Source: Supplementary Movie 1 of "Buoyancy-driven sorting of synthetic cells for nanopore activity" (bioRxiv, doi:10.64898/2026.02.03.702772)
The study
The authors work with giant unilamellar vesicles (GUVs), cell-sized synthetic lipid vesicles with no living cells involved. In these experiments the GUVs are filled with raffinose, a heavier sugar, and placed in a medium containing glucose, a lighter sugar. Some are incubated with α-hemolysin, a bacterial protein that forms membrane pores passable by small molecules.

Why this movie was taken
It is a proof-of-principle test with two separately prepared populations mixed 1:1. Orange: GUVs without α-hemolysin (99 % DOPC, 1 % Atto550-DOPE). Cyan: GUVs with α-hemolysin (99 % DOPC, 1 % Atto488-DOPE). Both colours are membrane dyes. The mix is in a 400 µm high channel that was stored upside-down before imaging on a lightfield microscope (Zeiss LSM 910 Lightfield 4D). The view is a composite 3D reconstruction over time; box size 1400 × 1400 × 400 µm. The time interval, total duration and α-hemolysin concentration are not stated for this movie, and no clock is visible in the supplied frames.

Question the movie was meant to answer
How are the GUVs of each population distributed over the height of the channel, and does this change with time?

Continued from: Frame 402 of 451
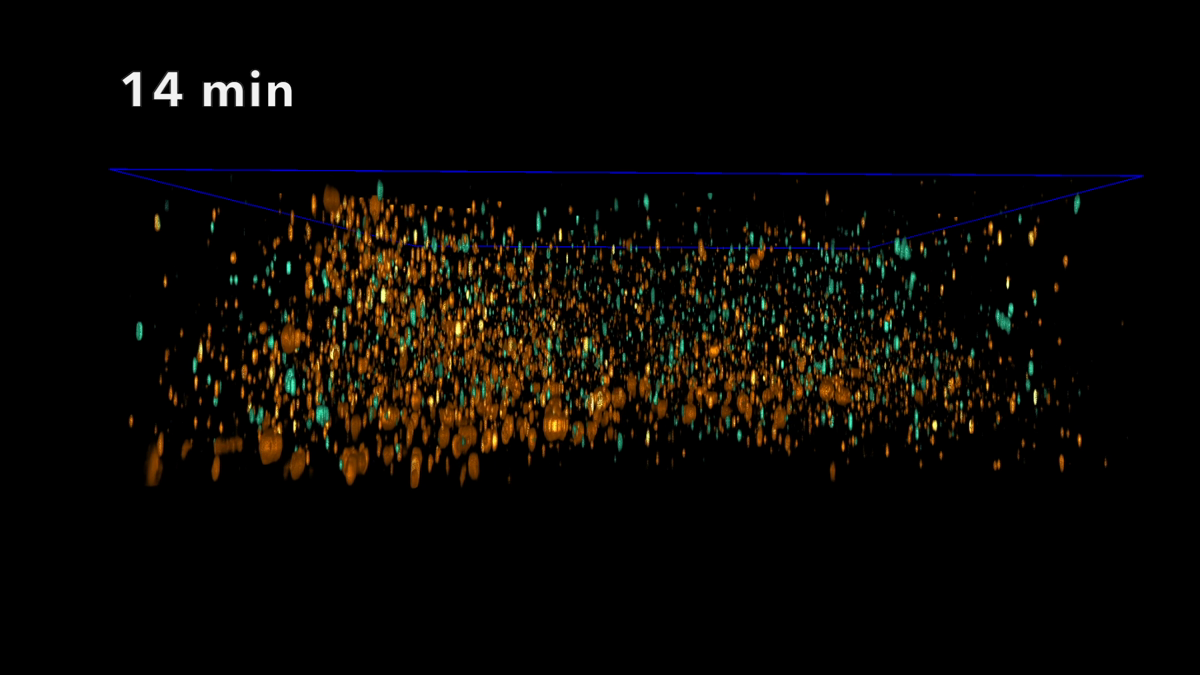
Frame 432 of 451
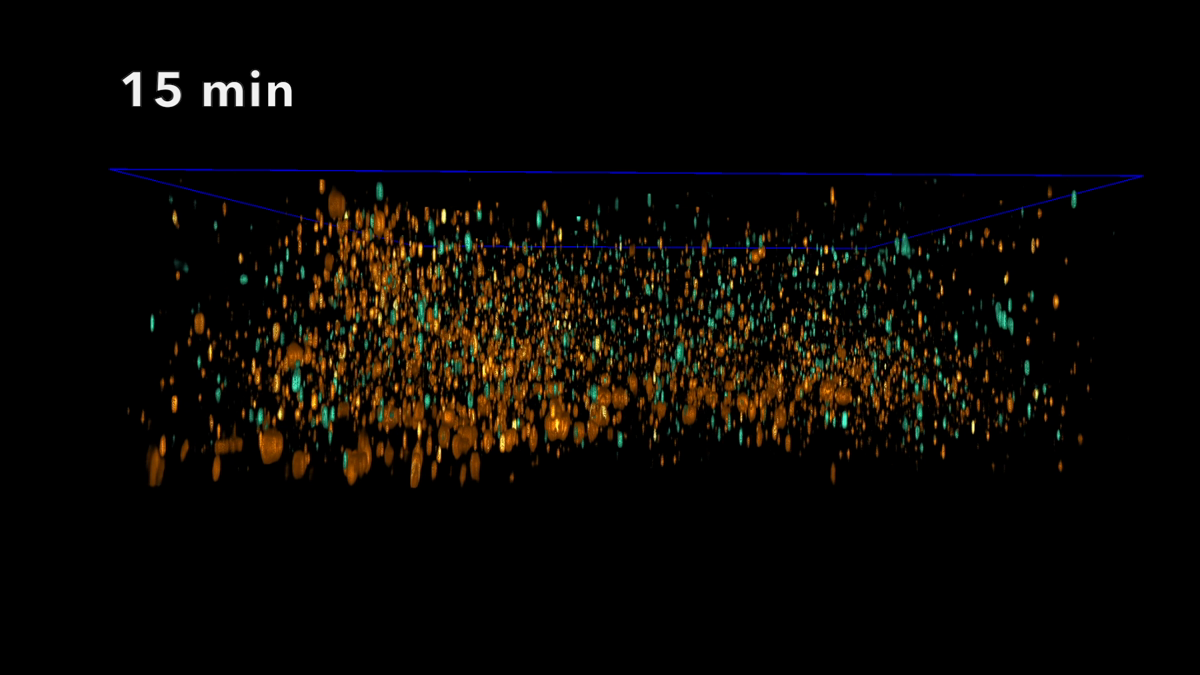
Retained raffinose still drives the sealed GUVs down at 15 min. On the crowded side, the large pore-free GUV sinks by about half its apparent height and closes on the upper member of the low treated pair, which holds its height. Both drift sideways by similar amounts, so a shared horizontal flow carries them while only the sealed vesicle has clear excess weight. Its descent looks slower than before, perhaps through backflow or hindrance near the floor; a second pore-free GUV below the ceiling falls about as far, so a general loss of cargo is unlikely.

The lower treated member stays level and now resolves into two slimmer vesicles side by side, supporting overlap rather than growth. Other treated GUVs hold their height or rise slightly, and one at the edge drifts inward and upward, as expected of nearly weightless vesicles in weak circulation.

Settled GUVs stay fixed, but small sealed ones remain high in the channel, so sorting is still partial.

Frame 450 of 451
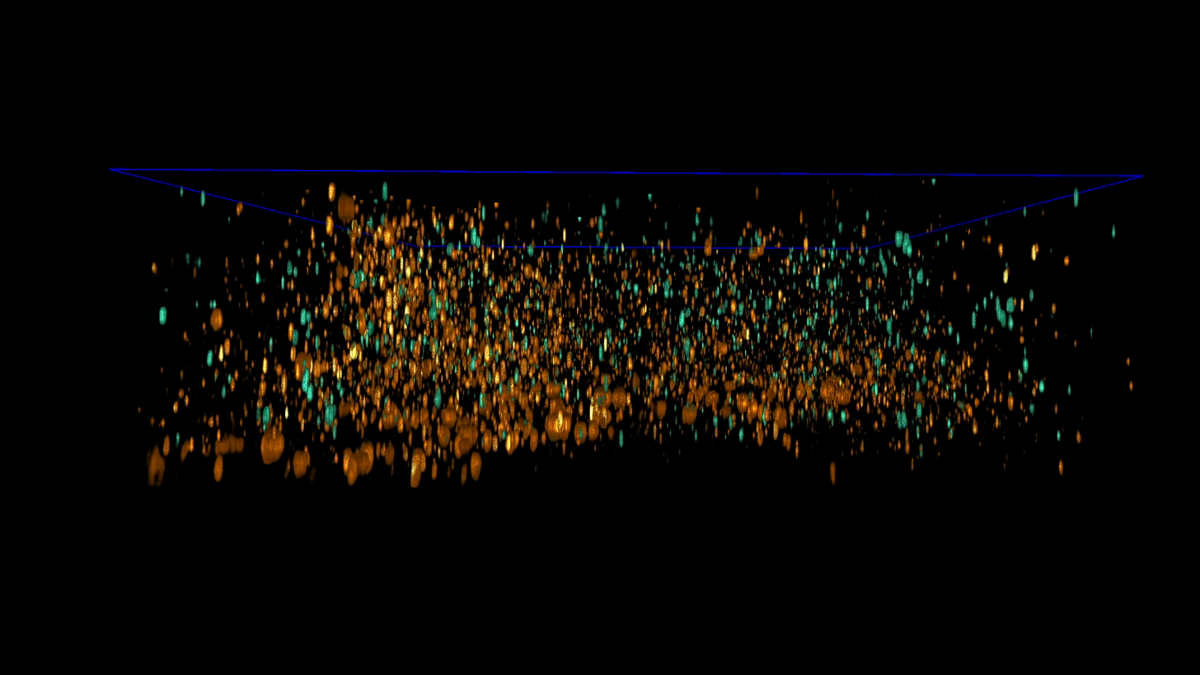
At the end of the recording, sealed GUVs are still sinking under their raffinose while α-hemolysin-treated ones float almost weightless. The large pore-free GUV on the crowded side drops by about two-fifths of its apparent height and now overlaps the upper low treated vesicle, which stays level as both drift inward. Its pace has not fallen further, so the slowing I noted was probably not progressive. The two slim treated vesicles below overlap again, and depth hides whether they touch. At the crowded edge, a treated GUV drifts inward and rises, and a pore-free one moves inward without sinking, which again suggests weak circulation.

Settled GUVs stay fixed. After about 15 min, most large sealed vesicles lie low, treated ones persist through the middle and upper channel, and many small sealed ones remain high, so sorting is incomplete. This fits pores equalising the sugars, although neither sugar nor pore was measured, and the populations may also differ in size.

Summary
Each GUV is a lipid bilayer enclosing dense raffinose in lighter glucose medium. A sealed bilayer holds its sugars and should sink, faster when large. α-Hemolysin pores should let the sugars exchange and remove that weight. At the start, both populations are intermingled from near the ceiling to the lowest vesicles. By the 01 min clock, large pore-free GUVs are falling past treated ones, and the first of them reach the floor and stay there. By 04 min they form a conspicuous bottom layer that keeps growing. Large treated neighbours mostly hold their height or sink slightly; around 05 min one falls only about a fifth to a sixth as far as a sealed vesicle of similar size. From the first minute to the last, most treated GUVs that can be followed creep upward, by a few micrometres per minute judged from the box size. Small pore-free GUVs rise too at first, so weak upward flow probably contributes. Sealed vesicles keep arriving from above or from the side, so at about 15 min many, mostly small-looking, remain high on one side.

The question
The movie answers this partly. The populations begin mixed (frame 1), then large pore-free GUVs accumulate low (frames 104, 217, 329 and 450), while treated GUVs stay spread through the height and are scarce among the large settled vesicles. The mean height of the Atto550 signal falls by about a twentieth of the visible height, while that of the Atto488 signal is unchanged. The difference in motion is clear, best shown by size-matched neighbours (frames 76, 133 and 154). Full layering is not reached: small pore-free GUVs persist high, and treated ones also occur low. The authors' repeat preparation sorts more cleanly: in ten minutes the share of Atto550 signal in the lowest zone rises from about 4 to 29 %, while that of Atto488 stays near 1 %. The perspective view mixes height with depth, so true height profiles need the 3D data. Loss of the sugar contrast through pores is the likely cause, but neither sugar nor pores were measured.

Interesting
Treated GUVs differ among themselves. Most hover or rise, but the largest one sinks early and slows smoothly from about 02 min to a standstill by about 09 min, and another starts to sink only around 10 min, beside a nearly stationary companion. Pore number, and so the speed of sugar exchange, may vary between vesicles, and the slowing one may be losing its last raffinose during the recording. I am moderately confident, since local flow could contribute. Co-loading a small pore-permeant dye and tracking its loss against settling speed would test this.

Some bright vesicles carry both dyes from the first frame on, and those at the edges rise or hold their height (04–14 min) like treated GUVs. Both separate channel movies show them, so overlapping views are unlikely to explain the isolated ones. They may be stuck pairs, or vesicles that exchanged or fused lipid, perhaps with α-hemolysin; my confidence in which is low. Imaging each population before mixing, and pairs at higher resolution, would tell.

Both populations share slow upward and sideways drift, and from about 13 min many drift together away from the crowded side while settled GUVs stay fixed. Sinking vesicles, or thermal convection, may drive this circulation, which also brings new pore-free GUVs into view. I am fairly confident of flow but not of its cause. Slight buoyancy of treated GUVs may add to their rise, since they rise more consistently than small pore-free ones. Neutrally buoyant beads, diluted GUVs and temperature control would separate these.

